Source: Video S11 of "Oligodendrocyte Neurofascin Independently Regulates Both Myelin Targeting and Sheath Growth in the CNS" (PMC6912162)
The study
The authors use live imaging in zebrafish larvae, with complementary work in mice, to ask how individual oligodendrocytes choose targets for myelin and grow their sheaths, and whether the cell adhesion molecule Neurofascin has a part in this.

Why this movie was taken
It follows myelinating glia in the spinal cord of a living, anaesthetised nfascb ue56 mutant larva (premature stop codon in neurofascin b), imaged from about 3.5 days post-fertilization. Greyscale shows membrane-targeted GFP in these glia: brighter signal means more labelled membrane. The main text gives the reporter as Tg(mbp:EGFP-CAAX), the video title as Tg(sox10:KalTA4, UAS:mEGFP); which is right is unsure. Neurons and axons are not labelled. Single panel, confocal z-stack time-lapse, lateral view, anterior left, dorsal up. The printed clock runs from 00:00 to 05:57, most likely hours:minutes; 66 frames make about 5.5 min per frame, although the methods state 10-12 min. No scale bar is visible in the supplied frames.

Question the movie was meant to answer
How does the labelled glial membrane change in shape and position over time in this mutant, and what kinds of structures does it form?

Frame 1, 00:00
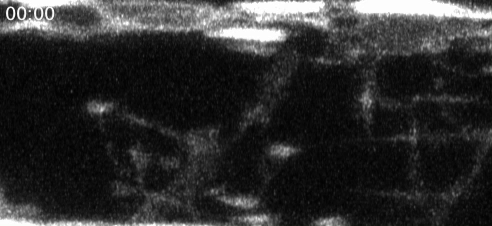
Oligodendrocytes in the larval spinal cord are the cells at work here. Each extends fine processes that sample axons, retracts most, and converts some into sheaths that wrap an axon and lengthen along it. Normally they settle on axons and largely spare neuronal cell bodies. Neurofascin is an adhesion molecule found on both glia and neurons, and its glial form helps join myelin to axon beside the nodes. This larva's neurofascin b carries a premature stop, so the movie can test whether membrane still reaches suitable targets and grows into normal sheaths.

At the start, the glia already hold much membrane along the dorsal and ventral margins, where the mGFP signal is brightest, probably in axon tracts that are myelinating. Between them the tissue is mostly unlabelled, so the dark space probably contains neurons rather than being empty. Glial processes cross it: a broad, faint arm slants down from the dorsal margin, and toward the tail thin strands run lengthwise, perhaps along single axons, meeting upright branches. Short, bright elongated patches could be young sheaths or cell bodies. Anteriorly and ventrally, a dim meshwork surrounds rounded dark gaps. These may be neuronal somata, but with neurons unlabelled, one frame cannot show whether they are being wrapped.

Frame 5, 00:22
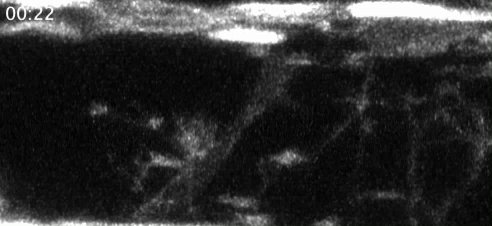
The glia are remodelling their exploratory processes within minutes while the established membrane stays put. The brightest membrane along the dorsal and ventral margins hardly moves, as expected if it already belongs to stable sheaths. In the tissue between, the slanting arm, broken midway at first, becomes a continuous band reaching almost to the ventral margin by about 00:11 and persists. The cell has probably extended or spread it, although a small focal shift could also have revealed its lower part.

Toward the tail, the long lengthwise strands fade or break up, upright branches rearrange, and a fine oblique process appears from 00:16 between an upright branch and a bright patch. Such turnover suggests that the mutant glia can still probe and withdraw, probably through actin-driven growth and retraction.

Beside the arm, dim membrane briefly outlines a rounded profile with a brighter rim. It could be a glial soma or membrane spread over a neuronal soma; its blurring by 00:22 leaves this undecided.

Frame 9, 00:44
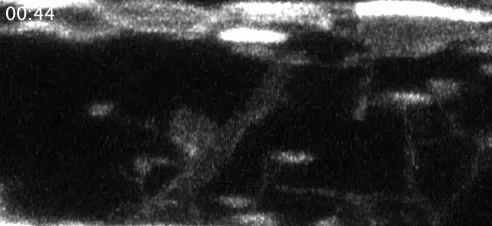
The glia are now consolidating some exploratory branches into what may be young sheaths, while withdrawing others. Toward the tail, dim, tangled processes give way from 00:27 to a patch that brightens and stretches lengthwise into a compact bar by 00:44, joined to an upright branch below. A second, fainter contact forms just beyond its tail end from about 00:33 and brightens. A branch spreading both ways along an axon would produce this T shape, though with axons unlabelled the target is inferred. The bright patch mid-cord also changes from a diamond to a lengthwise bar by 00:33 but then grows little.

The oblique process that reached toward that patch is gone by 00:33, and the nearby upright branch loses its lower part, ending bluntly by 00:44, as expected if it is retracting. Ventrally, a faint lengthwise strand reaches farther anteriorly from 00:38, at the level where a shorter strand lay at the start, so a process is probably re-extending along the same axon. Neurofascin b loss does not prevent such lengthwise contacts from forming here.

The rounded profile beside the arm was not transient as I suggested: it persists with filled-in signal. It could be a glial soma or membrane over a neuronal soma.

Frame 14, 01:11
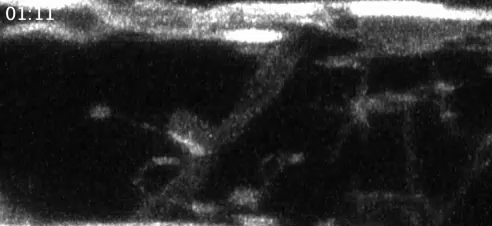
The glia are redistributing membrane among contacts that now look less settled than I implied. Toward the tail, the bar I called a probable young sheath bridges to the neighbouring upright branch by 00:55, but dims and becomes ragged by 01:11, while the junction takes on a star shape with short side processes. The mid-cord bar shrinks to a small patch with a curled process. These may be early contacts being tested or withdrawn, as oligodendrocytes commonly do, so neither yet shows lasting sheath growth. The blunt upright branch extends ventrally again by 00:55, then loses that lower part by 01:11.

Beside the arm, membrane concentrates along the rounded profile's lower edge, forming a bright oblique ridge by 01:06 as the profile itself becomes smaller. A fine strand joining it to the anterior patch grows clearer. Membrane may be gathering into a thicker process or fold, perhaps against a neuronal soma, but without a neuronal label a glial soma remains possible.

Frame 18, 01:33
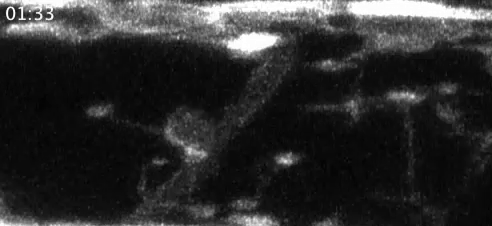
The glia are shifting membrane between neighbouring axon contacts rather than adding steadily to any of them. Toward the tail, a thin strand extends anteriorly past the star-shaped junction from 01:17, and by 01:28 a lengthwise process crosses both upright branches, probably along one axon. By 01:33 the star is small, while a compact bar has brightened atop the more posterior upright branch. This is the same T-shaped contact that was bright at 00:44: it dimmed but never left its place, so the glia are refilling an old contact rather than starting a new one. In other zebrafish oligodendrocytes, the same stretch of axon is often wrapped two or three times before a sheath becomes stable [PMC10198724].

The mid-cord contact was not being lost, as I suggested: it lengthens and brightens on a curved stalk by 01:28, then shortens again. The faint ventral strand largely fades.

The rounded profile has regained its size, with membrane still concentrated along its ventral edge, so its apparent shrinkage was not lasting. The intensely labelled dorsal bar looks thicker and tilted in the single frame at 01:33, for which a focal shift or slight movement is the simplest cause. It is probably a sheath, because oligodendrocyte somata in the study's wild-type recording are pale ovals beside brighter sheaths.

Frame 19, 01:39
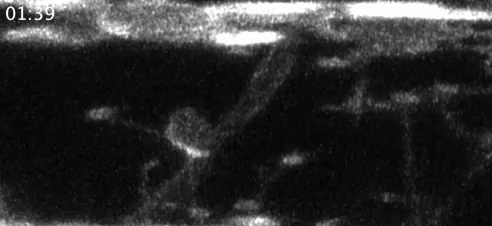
The rounded body and the slanting arm now look like hollow membrane outlines that meet. The arm's two edges carry more mGFP than its middle, as a membrane-labelled tube would in optical section, and its lower end runs into the rounded profile. Membrane spread over a neuronal soma and its process would look like this, but so would one labelled cell with a broad process of its own: in the study's wild-type recording a pale body with a broad, bright-edged process is also present. The edges therefore do not decide between these, and slightly sharper focus may have revealed them. The body's ventral side is different, because membrane there is gathered into a smooth crescent far brighter than the rest of its outline, from which fine strands descend. That one-sided build-up suggests a contact or fold at this face.

Toward the tail, the T-shaped bar has already dimmed and become ragged, while the star junction regains an upright branch. Membrane is again shifting along what is probably one axon, with no lasting sheath growth. The dorsal bar is slim and lengthwise again, so its thickening was brief and is weak evidence for a soma changing shape.

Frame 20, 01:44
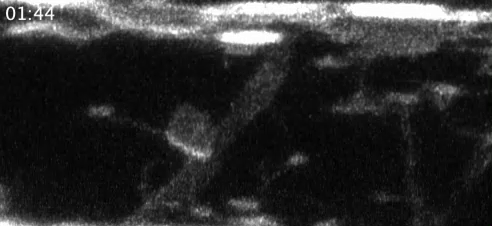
The broad arm now looks like one continuous process or sheet passing the rounded body on its way from the dorsal to the ventral margin, rather than ending in it. That weakens my previous reading of a single surface lining a soma and its process. The arm's mGFP is also more even across its width, so the tube-like edges did not last, and a small focal shift could explain either view. The rounded body keeps its dim fill and bright ventral rim, so the membrane gathered there is a persistent contact or fold. Whether it wraps a neuronal soma remains open.

Toward the tail, the glia again move membrane along the same probable axon: the star junction flattens lengthwise as its upper branch fades, while the most posterior contact brightens into a wedge. The mid-cord contact shortens. Along the anterior dorsal tract, membrane resolves into a wavier band, perhaps sheaths shifting slightly in or out of focus; this alone does not show growth.

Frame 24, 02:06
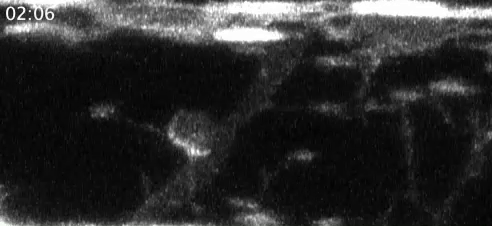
The glia keep probing, but one contact toward the tail is starting to behave like a growing sheath. The most posterior contact, a wedge at 01:44, flattens by 01:50 and by 02:06 is a tapered lengthwise bar about half as long again as at 01:39, as expected if membrane is spreading along an axon. A dimmer contact had already held this place since about 00:33, so growth follows a wait of about an hour. Persistence and growth together make it the best sheath candidate so far, though neither proves stable ensheathment.

Around it, processes still turn over within a frame or two. A fine lengthwise strand reaches anteriorly at 01:50, joins the contacts into one line by 02:01, then breaks into patches. An oblique branch links the posterior bar to a neighbouring process at 02:01 and has largely faded by 02:06, while an upright branch from the dorsal tract fades and returns.

The bright crescent under the rounded body persists and lengthens slightly while the dim fill stays steady, so membrane is stably placed at this face. The arm also fades at 02:06; thinning or a focal shift could explain both its dimming and its softer edges.

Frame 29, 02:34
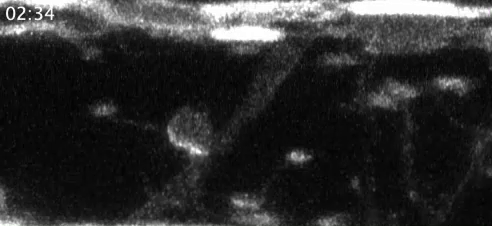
The glia are drawing membrane out of an exploratory strand and concentrating it at contacts that may become sheaths. Toward the tail, the fine lengthwise strand still reaches anteriorly at 02:12, then fades from its anterior end. The contact atop the upright branch meanwhile brightens into a bar by 02:23. A patch forms just anterior to it at 02:28, and by 02:34 the two merge into a broader, ragged mass. The strand's membrane may have been pulled back into this contact, although fresh delivery through the branch is also possible. The most posterior bar keeps the brightness and roughly the length it had reached by 02:06, which supports a stable contact whose growth has paused.

The mid-cord contact lengthens by 02:23, then shortens by 02:34 as its stalk fades, repeating its earlier cycle. The arm is distinct again from 02:12 but stays fainter than it was around 01:50, so part of its dimming has lasted. The rounded body keeps its dim fill, and its bright rim extends up the anterior side, as partial wrapping of a soma could produce; a glial soma remains possible.

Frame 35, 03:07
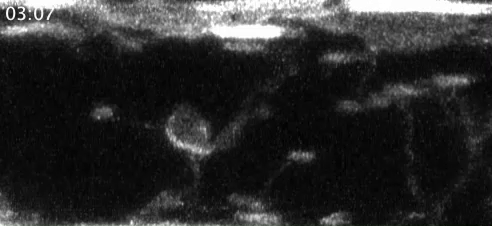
The broad arm is losing membrane while the rounded body beside it gains a more complete rim, so membrane may be moving between them. The arm narrows from 02:45, sprouts a short side process by 02:50, then thins from its dorsal end, which keeps only about half its earlier signal by 03:07. Below the body, the band is largely reduced to a fine upright stalk by 03:07. A focal shift would not easily explain the side process. What remains of the arm joins the body's ventral edge, so I was probably wrong that it merely passed by. On the body, a bright spot appears on the posterior side at 02:45-02:50 and is followed by a posterior rim, so that bright membrane now edges roughly two-thirds of the outline, up from just under half. This cup would be expected if glial membrane is spreading over a neuronal soma, though a glial soma could also look rimmed.

Toward the tail, the ragged mass spreads anteriorly along what is probably one axon by 02:45, meeting a dorsal branch. Its anterior end shrinks by 02:56, then partly recovers. The posterior bar stays bright; it lengthens briefly at 02:39-02:45 but by 03:07 is no longer than at 02:34, so it is stable without net growth here.

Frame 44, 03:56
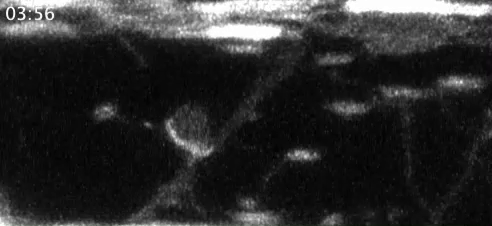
The glia toward the tail have sorted one continuous strand of membrane into separate contacts, a step that could precede individual sheaths. The ragged mass smooths and reaches anteriorly by 03:23, stays connected through 03:40, then parts into two compact bars by 03:56, leaving three stepped segments with the posterior one. These could lie on one axon, as I assumed, or on neighbouring axons, which their stepped levels would suit. The posterior bar has been bright for over two hours on a contact more than three hours old; its tail end creeps tailward while its anterior end gives up a little, so it shifts more than it lengthens. A dorsal branch curls at 03:18-03:23 and is gone by 03:40, probably a withdrawn probe.

The arm was not being lost, as I suggested: its dorsal end partly returns by 03:29-03:40 and the ventral band refills by 03:51. Meanwhile the rounded body's posterior rim lasts to about 03:40, then fades, leaving an anterior-ventral crescent along about half the outline, so wrapping has not progressed. Membrane exchange or a focal shift could explain both.

The mid-cord contact dims to a short remnant by 03:23, then lengthens again on its stalk, continuing its cycle. A fine process newly descends from the anterior dorsal tract.

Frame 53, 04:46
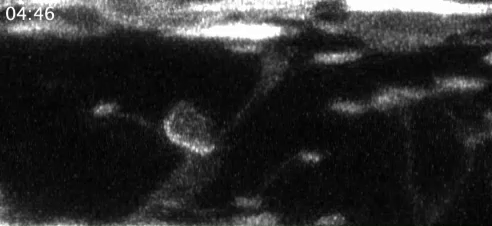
The glia are holding their main contacts while moving membrane within them. On the rounded body, bright mGFP stays an anterior-ventral crescent along about half of the outline, under a dim dome. A thin edge shows faintly around the dorsal-posterior side at 04:24 and again on the dorsal side at 04:46, but neither the crescent nor the dome gains signal, so the cover is steady rather than spreading. A firmly held one-sided contact fits partial cover of a neuronal soma, though a labelled soma with membrane pressed against one face remains possible.

The arm's membrane meanwhile shifts dorsally: its upper part swells into a spindle by 04:24, and by 04:46 only a fine thread runs from it toward the body. The process from the anterior dorsal tract breaks up by 04:13 and then vanishes, probably a withdrawn probe.

Toward the tail, the segments I described as sorted into separate contacts touch again: the middle one thickens by 04:24, and by 04:46 it runs into the anterior one and faintly bridges toward the posterior bar. The segments keep their stepped levels and the posterior gap stays dimmer, so they could be neighbouring sheaths that overlap as easily as one contact re-forming. The posterior bar is about a fifth longer at 04:13-04:35 than at 03:07, then shortens slightly. The mid-cord contact lengthens by 04:35 and is short again by 04:46.

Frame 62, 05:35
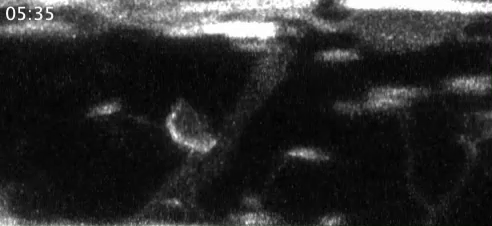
The glia keep the rounded body's bright anterior-ventral crescent in place while the thin cover on its other side wavers. The dome dims slightly from about 05:19, and in the single frame at 05:35 an oblique, nearly straight edge replaces its rounded dorsal-posterior outline. A thin sheet briefly drawing back from a firmly held cup, probably on a neuronal soma, would do this; so would a small focal shift, and one frame cannot separate them.

The arm's membrane refills the gap beside the body by 04:57, narrows there by 05:19 and is broad but faint again by 05:35, so its thinning is reversible.

The mid-cord contact lengthens on its stalk from 05:02 into a tapered bar, perhaps spreading along an axon, though earlier lengthenings reversed. Toward the tail, the line of contacts parts clearly again before the posterior bar, and its anterior segment dims. The posterior bar, now on a contact about five hours old, continues to shift tailward: its tail end advances while its anterior end withdraws, as expected of a young sheath adjusting its position along an axon.

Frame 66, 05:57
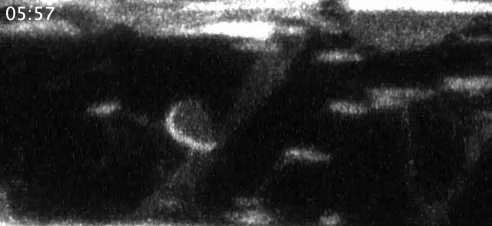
The glia keep the rounded body covered: the straight edge of 05:35 was brief. The dim dome fills out again over the dorsal-posterior side from 05:41 to 05:46, with a faint dorsal rim, while the anterior-ventral crescent stays anchored and ends as a smooth cup. A firmly attached patch with a changeable thin margin would behave this way, probably on a neuronal soma, though a labelled soma is not excluded. In another study, nfascb mutants wrap neuronal cell bodies in growing numbers from 3 days onward, whereas most wild-type larvae show some at 3 days and have mostly lost them by 4 days [PMC6805957]. Persistence at about this age would therefore fit mistargeting without neurofascin b, but this movie alone cannot assign the cause.

Toward the tail, the anterior segment I called dimming brightens into a compact bar by 05:46; the middle one partly separates from it, then flattens lengthwise by 05:57. The posterior bar has been bright for over four hours, on a contact held for more than five, and the mid-cord contact keeps its recent length on its stalk. Sheath-like contacts therefore still form and persist in this mutant, alongside the membrane on the rounded body.

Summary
Oligodendrocytes extend fine processes, test possible targets, withdraw most contacts and turn some into sheaths. In this neurofascin b mutant, the brightest membrane along the dorsal and ventral margins largely stays in place while the glia remodel the tissue between. Over the first 1.5 hours, strands and branches there change within minutes. Toward the tail, membrane concentrates into lengthwise bars at places that persist: the most posterior contact holds its position from about 00:33, brightens and grows from about 01:44 to 02:06, then lengthens only modestly while shifting tailward, its tail end advancing as its anterior end withdraws. Its neighbours repeatedly dim, refill, join and part. The mid-cord contact lengthens and shortens on its stalk, ending about as bright and only slightly longer than it began, and farther tailward.

Meanwhile, membrane gathers on a rounded body as an oblique ridge (from about 00:50, bright by 01:06-01:11), becomes a crescent by 02:06, edges about two-thirds of the body at 02:45-03:12, then settles from about 03:50 as a smooth cup along about half its outline. Its dorsal-posterior cover remains thin and reversible. The body is probably a neuronal soma. The slanting arm beside it thins and refills repeatedly and ends fainter than it began.

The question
The movie answers this partly. It clearly shows labelled membrane reorganising from a branched network at 00:00 into two kinds of lasting structure: lengthwise, sheath-like bars (02:06, 03:56, 05:57) and a cup around part of a rounded body (01:11, 02:06, 03:07, 03:56, 05:57). Sheath-like contacts therefore still form and lengthen in this mutant, alongside what is probably partial wrapping of a neuronal soma. In another study, nfascb mutants kept such wrappings of neuronal cell bodies, while most wild-type larvae had a few at 3 days that had mostly gone by 4 days [PMC6805957]. Without a neuronal label, a labelled glial or other soma is not excluded: the study's wild-type recording also contains pale, weakly labelled bodies, one with a broad process. The bars' axons are inferred. One mutant larva cannot show that neurofascin b loss causes the cup, slows the sheaths or alters process turnover.

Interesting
1. The cup is asymmetric: its anterior-ventral rim stays for hours, about three times as bright as the dome, while the opposite side fades and returns. Adhesion may be concentrated on one face of the soma, or the membrane there may be folded or layered. The asymmetry is clear, its cause uncertain. A neuronal membrane label, a glial nuclear label and electron microscopy of the same cell would test this.

2. Contacts toward the tail dim and refill at the same places and end as stepped segments. Other zebrafish oligodendrocytes wrap the same stretch of axon two or three times before a sheath is stable [PMC10198724], so these may be repeated attempts on one axon, or sheaths on adjacent axons. I am fairly sure of the pattern, not of the targets. Single-axon labelling with sparse glial labelling would decide; calcium imaging in sheaths could test what drives the mid-cord contact's cycles.

3. Fine linking processes become sparser as bars persist, their labelled area toward the tail falling to roughly half. The glia may be ending a limited exploratory period, as individual zebrafish oligodendrocytes start all their sheaths within about five hours [PMC5912901]. Overall signal falls by less than a tenth and the bars do not dim, so bleaching is probably not the whole reason, though it could hide the faintest processes. Counting processes in mutant and wild-type siblings, with bleaching controls, would test it.

